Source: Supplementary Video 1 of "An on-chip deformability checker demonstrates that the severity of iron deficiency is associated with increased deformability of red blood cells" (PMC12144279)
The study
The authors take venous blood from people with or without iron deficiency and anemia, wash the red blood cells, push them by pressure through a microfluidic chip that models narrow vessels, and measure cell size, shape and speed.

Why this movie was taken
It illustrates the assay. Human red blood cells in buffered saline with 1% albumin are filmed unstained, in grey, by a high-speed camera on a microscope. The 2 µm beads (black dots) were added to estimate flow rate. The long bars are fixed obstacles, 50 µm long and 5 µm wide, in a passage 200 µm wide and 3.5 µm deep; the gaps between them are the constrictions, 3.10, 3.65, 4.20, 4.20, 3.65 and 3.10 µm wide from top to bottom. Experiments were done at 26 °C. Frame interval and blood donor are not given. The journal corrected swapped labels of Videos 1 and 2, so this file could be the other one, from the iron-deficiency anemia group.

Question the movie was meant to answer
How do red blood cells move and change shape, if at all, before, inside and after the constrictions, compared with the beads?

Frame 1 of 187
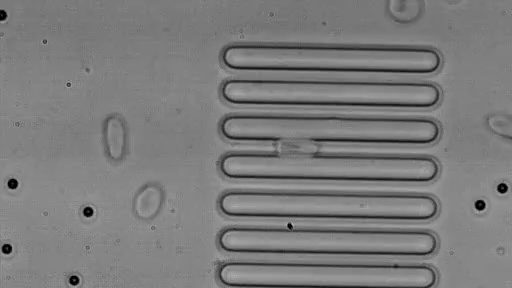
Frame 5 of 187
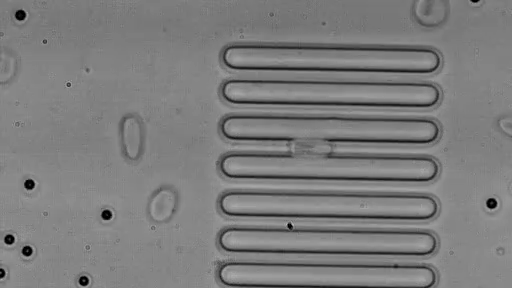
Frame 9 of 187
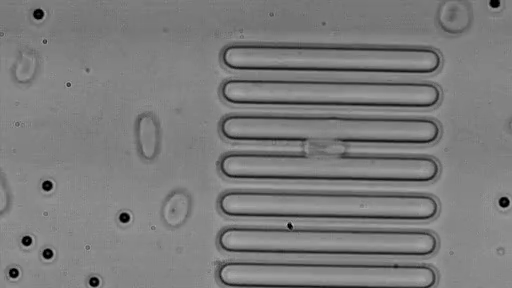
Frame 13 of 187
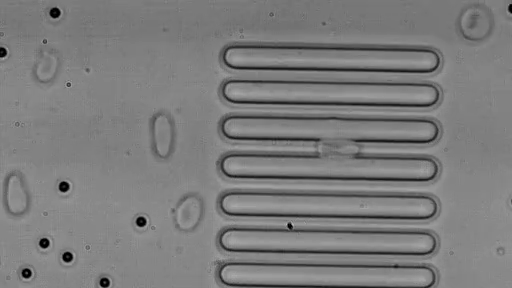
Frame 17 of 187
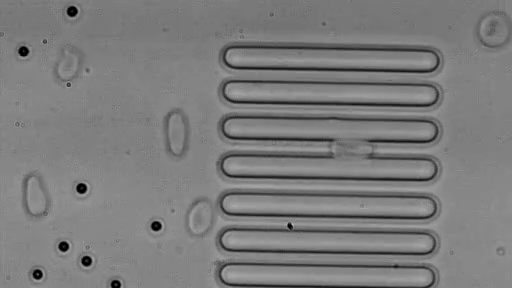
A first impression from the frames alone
Cell form, more than slit width, seems to rank the transit speeds. Approximate speeds in µm per frame are: narrow cell in a 3.65 µm gap, 1.03; tilted oval cell in the other 3.65 µm gap, 0.94; streaked cell in a 4.20 µm gap, 0.80; streaked cell in the upper 3.65 µm gap, 0.63; pear-shaped cell in a 3.10 µm gap, 0.61. A cell in the widest slit is thus slower than two cells in narrower slits, and two cells in the same slit differ by about 40%. Both slow cells in the wider slits show internal streaks when confined and are round when free (one before entry, one after exit). The faster cells were elongated before entry. Inference: a folded disc, or a cell with more volume or membrane, may seal the slit's corners and raise drag. Simple hydraulics would predict faster flow in the wider gap, so slit-averaged speed may mix cell geometry with stiffness.

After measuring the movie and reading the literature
Oval red cells outrun round ones in slits
In one short film, one elongated red blood cell went through a slit 1.7 times faster than one round cell of similar area in the same slit, but the round cell was already slower before the slit, only five cells were seen, slit width matters about as much, and the makers of the chip have already described why oval cells squeeze through more easily.

The tests that would settle the matter cannot be run on this film: more matched cells, empty-slit flow in every gap, and stiffness of each cell. The closest available check went partly against a pure slit effect, as noted below.

Five of five red cells in the slits were retracked: two elongated cells in 3.65 µm slits at 1.05 and 0.95 µm/frame, a round cell in a 4.20 µm slit at 0.80, a round cell in the upper 3.65 µm slit at 0.63 and an elongated cell in a 3.10 µm slit at 0.63. The first reader's numbers stand, and the image is stable.

Only one pair shares a slit. An oval cell (aspect 0.51) was 1.66 times faster than a round one (0.945) of similar area, 38 and 41 µm2. But the round cell was already 18% slower in the open passage at the same place, so the slit itself accounts for about 1.36. Beads in the lower lanes show no trend, while the upper lane slowed early; weaker local flow, or more drag on the round cell everywhere, could explain the upstream part. A third cell, in the matching slit, is intermediate in form and speed.

Entry frames suggest a reason: two of three oval cells lie crosswise, catch on a bar, swivel and enter tip-first, so the short axis is squeezed; the round cell enters broadside and folds. This is seen. That it causes the speed difference is inferred.

"Form more than width" is not shown. Elongated cells differ 1.68-fold between 3.65 and 3.10 µm, round cells 1.27-fold between 4.20 and 3.65 µm, one pair each, both in the expected direction. After dividing by calculated empty-slit flow, three of three oval cells rank above two of two round ones, a 1 in 10 event by chance, with two nearly tied. Short-axis strain alone does not order all five.

The folding mechanism has weak evidence against it: slit cells imaged in Video 2 are all folded, yet two move as fast or faster relative to the flow. One of those is small and slightly oval, and optics differ. Beads in Video 2 also vary by up to a third at one slit width. The form effect could not be tested there.

The source paper reports that ovality goes with a higher deformability index across donors and explains it by alignment and short-axis compression. The group's 2016 paper states the bias for oval cells and found it unimportant for its correlations. What is left is one matched pair and a modest caution: recompute the index with the short axis.

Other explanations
1. Stiffness, thickness or haemoglobin content differs and goes with form (about 20%). For: the paper ties thin cells and low MCHC to speed; a thicker or broader B would also drag more upstream in a 3.5 µm deep passage, as seen. Not measurable per cell. Not excluded.

2. Local flow was weaker for B (about 10% as main cause). For: B upstream 3.20 against A 3.90 px/frame, and the upper lane slowed early in the film. Against: a bead at y 143 ran at 4.89 px/frame at fr 172-185, near B's lane during B's transit, and an 18% deficit cannot give a 40% one. Other cells in slits may change local flow; not tested.

3. Folding seals slit corners (reader's proposal; about 10% as main cause). For: both slow round cells show streaks. Against: all slit cells imaged in Video 2 show dark folds, yet relative to upstream beads its 3.65 µm cell runs at 0.75 (B 0.56) and its 4.20 µm cell at 0.78 (main 0.75). This is weak: that 3.65 µm cell is small and slightly oval (aspect 0.80), which fits the form reading as well, and optics differ.

4. Empty-slit flow ranks like the cells: untested in 3 of the 4 slits used. The one bead, in gap 5, rose from about 6.0 to 7.7 px/frame as the leading cell left. It cannot explain A against B by slit geometry, since they share a slit. In Video 2 beads in 3.65 µm slits ran 2.76-3.49 and in 4.20 µm 2.92-3.91 px/frame: up to about 27-34% spread between beads at one width, without any cell form, so spread of this kind is part of the assay.

5. Slit flaws (bump in gap 2, debris at gap 6, speck in gap 5): A and B both slow a few per cent past the bump; debris may add to gap 6's slowness.

6. Cell size: gap 3's cell is the largest (47 µm2) and may be slow partly for that; it does not explain A against B.

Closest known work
PMC6190329 (opened), nearest: the same group's 2016 checker. Section 5.2 sorts cells as round, elliptical along or across the flow, says equivalent diameter may be inadequate, that deformation might be over-estimated when only the short side is compressed, and that across-flow cells bend or fold. Same: chip idea and explanation. Differs: leaving out elliptical cells still gave correlations of 0.90 or more, so shape was judged not significant in five subjects, which counts against a large effect. Left as new: one matched oval/round pair in one slit.
PMC12144279 (opened): donor-level ovality against the index.
PMC7303906 (opened by keyword): surface-to-volume ratio and membrane affect cells leaving a constriction; different readout.
PMC6470855 (not opened; abstract opening): simulated red cell in a narrow rectangular channel.

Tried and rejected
An early claim that flow was steady everywhere was too broad: the upper lane slowed and B was slower upstream; narrowed. Short-axis strain from halo-inclusive outlines seemed to order all five speeds; the tighter rim fit broke this for gap 6. Rim fits after exit for A and gap 6 cut across the cell and were dropped; one gap 6 pre-entry fit (fr 54) failed and the median was used. Video 2 gap 1 cell (seen only near exit) and second gap 6 cell (still entering) were not used for speed. Video 2 rim sizes come from the bright inner ring at low resolution and are not compared in absolute size with the main movie. A fall in mean frame difference suggested declining flow; beads in the lower lanes showed none.

